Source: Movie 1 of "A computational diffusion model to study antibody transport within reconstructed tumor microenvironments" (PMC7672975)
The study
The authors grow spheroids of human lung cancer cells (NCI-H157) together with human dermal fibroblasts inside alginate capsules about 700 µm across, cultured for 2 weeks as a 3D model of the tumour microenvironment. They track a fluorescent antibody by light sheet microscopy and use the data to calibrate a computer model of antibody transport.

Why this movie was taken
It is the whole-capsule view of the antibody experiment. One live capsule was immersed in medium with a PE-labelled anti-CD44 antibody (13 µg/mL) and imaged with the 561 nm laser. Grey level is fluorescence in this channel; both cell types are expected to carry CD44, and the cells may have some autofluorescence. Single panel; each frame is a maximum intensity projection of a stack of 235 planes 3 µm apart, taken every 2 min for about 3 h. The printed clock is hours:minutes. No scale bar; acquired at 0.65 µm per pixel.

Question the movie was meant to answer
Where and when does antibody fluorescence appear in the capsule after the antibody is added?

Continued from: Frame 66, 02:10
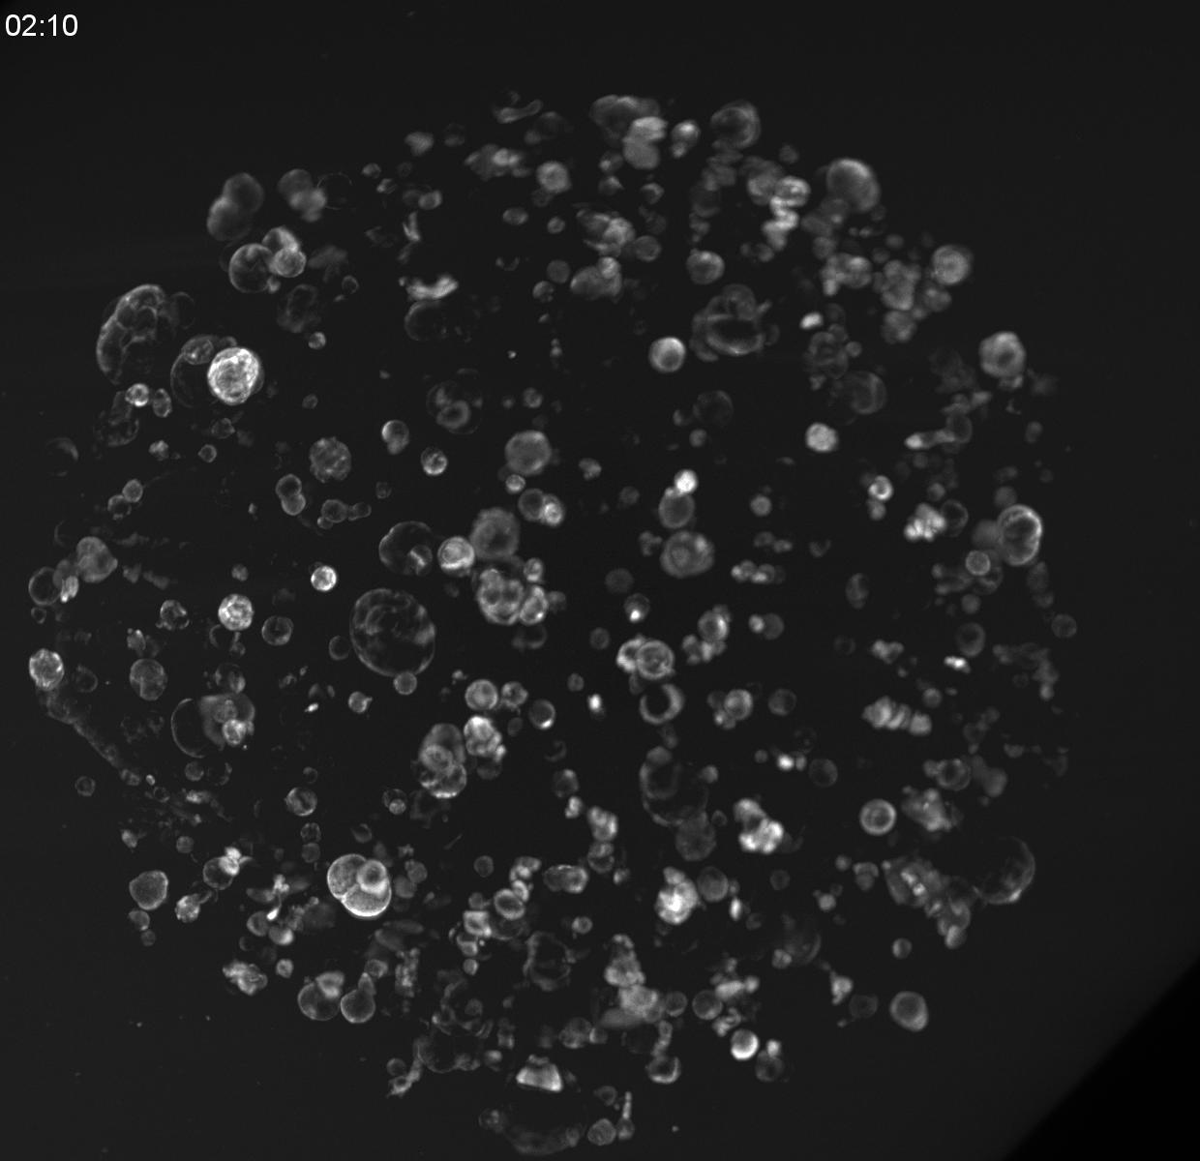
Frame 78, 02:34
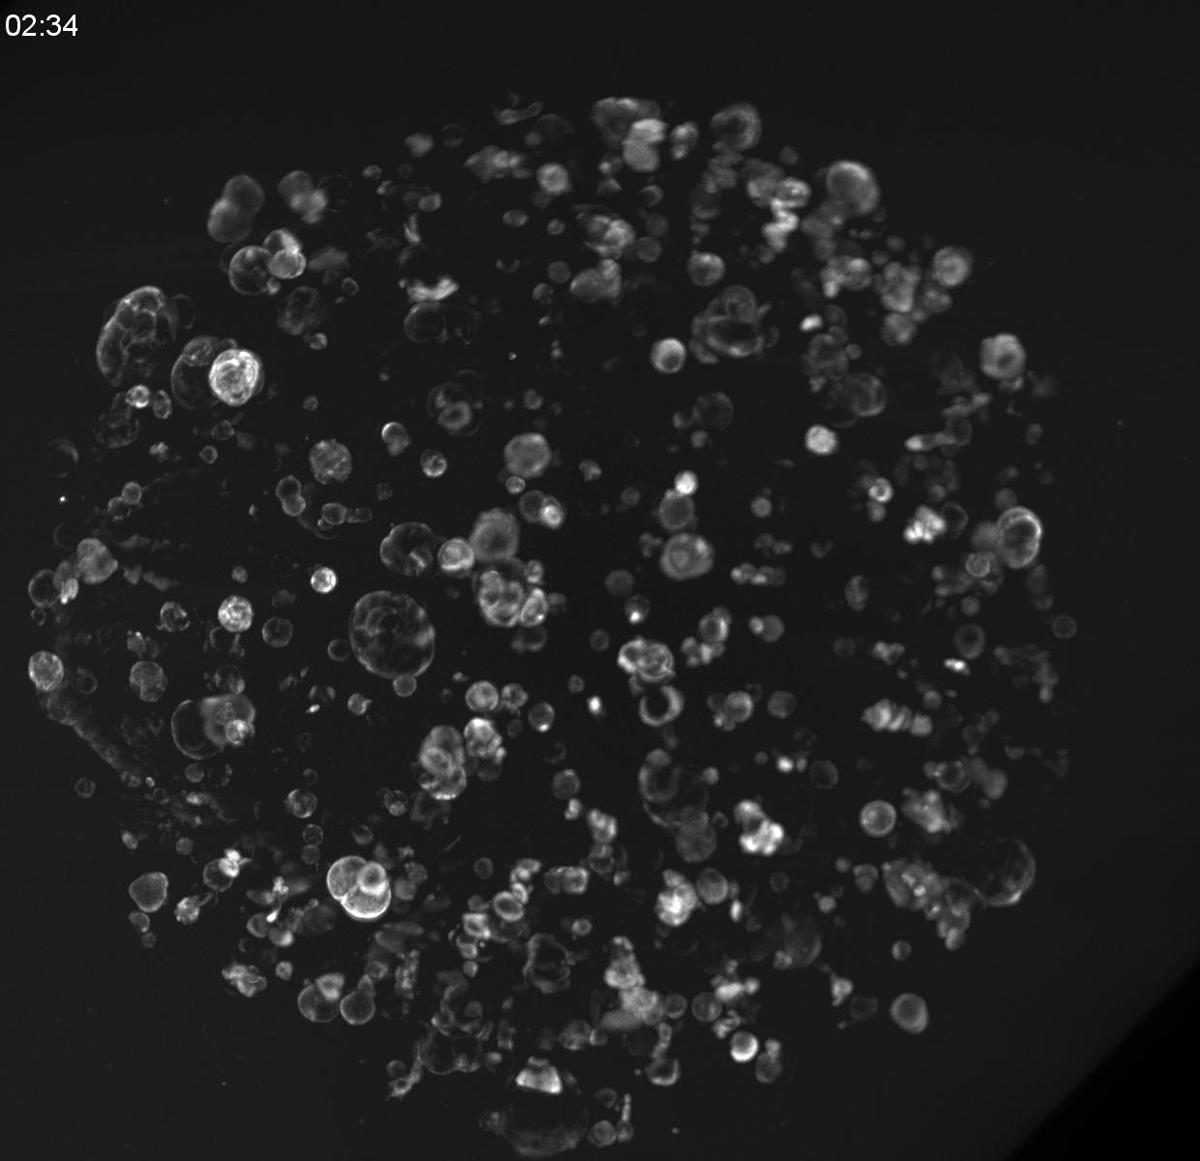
Antibody is still accumulating on the late, large clusters, while most small cells labelled early stay the same. The cluster left of the middle, the one just below the middle and its smaller neighbour each gain about a third or more over these 24 minutes, and the upper left margin cluster gains about a quarter. Even after two and a half hours, then, large clusters have not reached equilibrium, although the cluster left of the middle keeps a dim centre.

At the lower margin, a cluster that showed mainly an outward crescent at 02:10 now has a faint, nearly round outline reaching up to the bright cup-shaped body. The companion mid-capsule plane shows a closed rim at this place by 00:56, so the outline is probably old label rising above the haze rather than antibody spreading to sheltered membrane. The bright body may be part of this cluster or a separate cell projected over it.

The curved line along the lower left margin brightens, and a faint upper arc now strengthens to match it. In the companion plane a dim aggregate roughly 190 µm across lies here, labelled mainly on the side facing the capsule surface. The lines therefore probably mark the edge of a very large cluster, though matrix or a thin cell layer remains possible.

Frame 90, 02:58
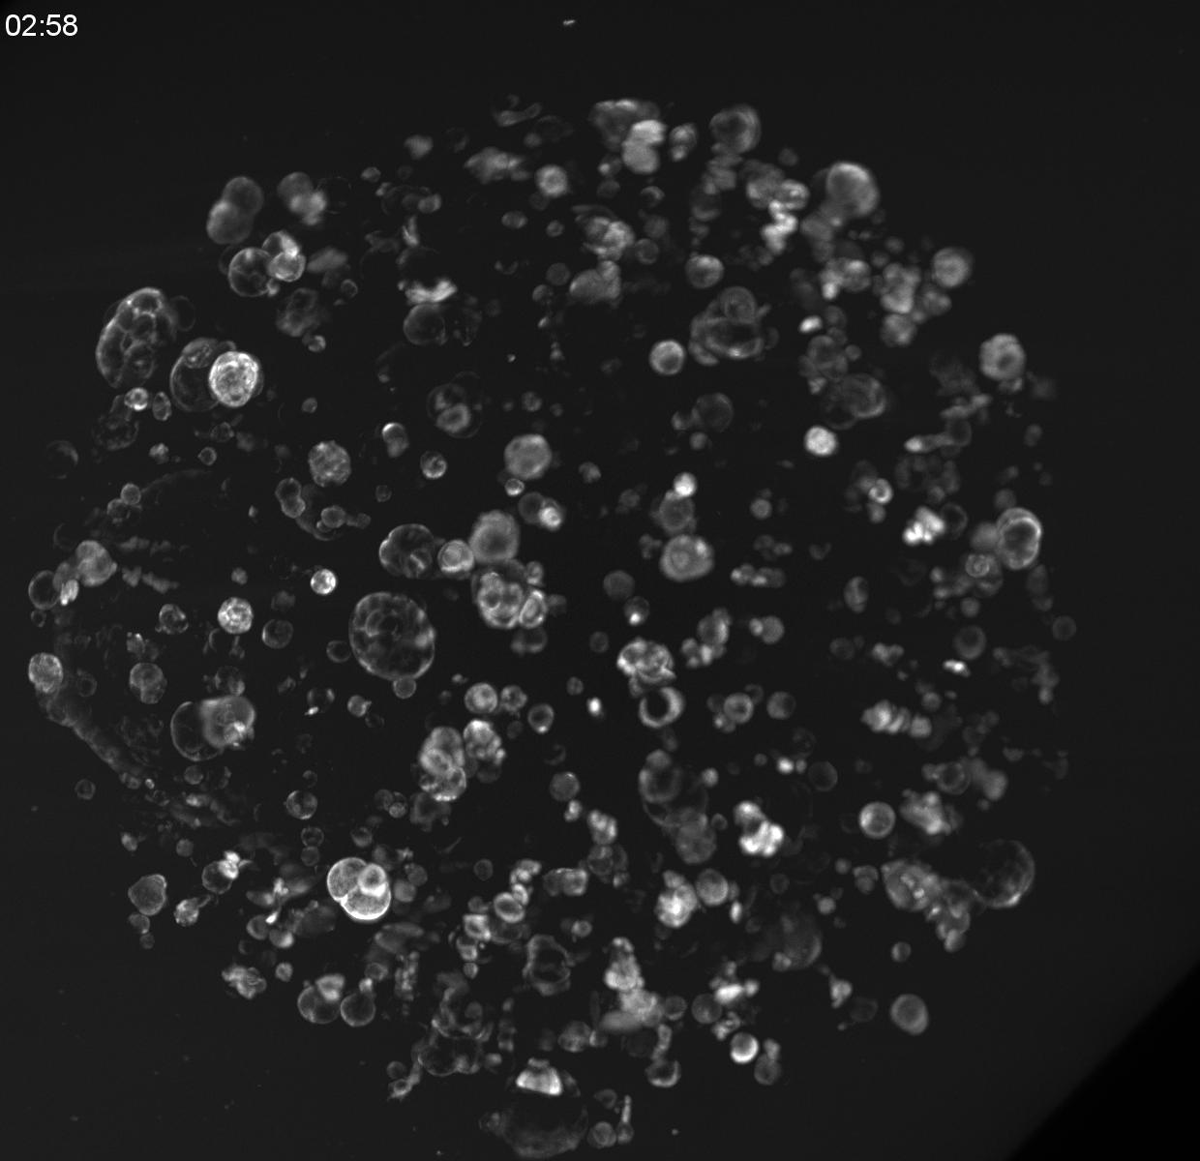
Antibody binding has levelled off on the small cells labelled early, but not on the late, large clusters. Nearly all of the earliest small cells stay within about a tenth of their 02:34 brightness, and the haze is steady, so there is no sign that the surrounding antibody is running out. Their surface CD44 is probably near its balance of binding and release, perhaps with some internalisation or bleaching.

The big cluster left of the middle, the one just below the middle and its smaller neighbour each gain about a quarter over these 24 minutes, and the upper left margin cluster gains somewhat less. The cluster left of the middle acquires firmer internal borders, but its centre remains dim. The faint outline at the lower margin and the curved band along the left margin also strengthen modestly. Loading is slowing in proportion, yet these targets have not reached a plateau.

Some asymmetry has outlasted the early loading phase: the thick ring below the middle still has a gap, although the gap is beginning to gain label. I would therefore qualify my earlier reading of crescents as a delivery delay: in some targets, uneven CD44, lasting obstruction or one-sided imaging probably contributes. Steady surface label on the early cells does not show that cluster cores are filled.

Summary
Lung carcinoma cells and fibroblasts in alginate take up PE-anti-CD44 from the medium; the antibody diffuses through the gel and is probably concentrated by CD44 at cell surfaces. At 00:00 only scattered bodies were bright; most kept gaining antibody, while one at the lower left stayed constant and may be dying or autofluorescent. From 00:02 to 00:14 new rims strengthened in place, near the periphery often as outward-facing crescents; some closed into rings within minutes. At 00:16 many peripheral outlines appeared together, but a simultaneous fall in haze mostly unmasked label already there. By 00:56 label reached much of the projection, and the earliest small cells were nearing a steady level. Large clusters lagged: several were faint or undetected at 00:56, then gained outlines and internal borders through 02:34. By 02:58 early small cells were steady, but several large clusters were still gaining about a quarter per 24 minutes, so only the early targets fit binding near equilibrium. The average outward bias of peripheral cells largely faded by 01:22, which supports delivery delay, but a few targets stayed lopsided.

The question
The movie answers this partly. Antibody fluorescence is seen first on scattered, exposed surfaces (00:00 to 00:14), then on many peripheral cells (clear of the haze from 00:16, but probably labelled earlier), across much of the projection by 00:56, and last on large clusters and their internal borders (01:22 to 02:58), which have not reached a plateau. Frames 00:14, 00:56, 01:46 and 02:58 show the sequence. Inward penetration cannot be read here because the projection collapses depth: central rims may be shallow and internal borders may lie on upper or lower surfaces. The companion film of one mid-capsule plane supplies it: label lies within about the outer 120 µm at 00:16, 150 µm at 00:40, 180 µm at 01:22 and 215 µm at 02:58, leaving the middle of that plane unlabelled. Whether antibody or cells are missing there is not shown. The exact delay after antibody addition is also unknown, and no isotype control confirms CD44 specificity.

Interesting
First, targets load at very different rates: the large cluster left of the middle was nearly invisible at 00:56 and still rising at 02:58, while small cells beside it in the projection were steady. Greater depth, dense surface matrix, hyaluronan occupying CD44, or low CD44 could explain this. I am confident of the lag, not the cause. The original plane-by-plane stack would give the depth; hyaluronidase treatment, a smaller antibody fragment, and CD44 staining of dissociated cells would separate the rest.

Second, some labelling stays lopsided: the thick ring below the middle keeps a gap at 02:58, although the gap is slowly gaining label. CD44 could be polarised, or contacts blocked. The bright cap at the lower margin is weaker evidence, because the companion plane shows a closed rim there by 00:56. I am confident that the ring's asymmetry persists, not of its cause; imaging from opposite sides and staining sections would test it.

Third, a curved band along the left margin, faint by 00:58 and continuous by 01:22, is more extensive by 02:58. In the companion plane it borders a dim aggregate roughly 190 µm across, labelled mainly on the side facing the capsule surface and dim inside. It is probably the edge of that aggregate, which would make it the clearest case of surface label with an unfilled core. CD44-bearing matrix or a cell layer remains possible; neighbouring planes, an isotype control and fibroblast and hyaluronan markers would help.

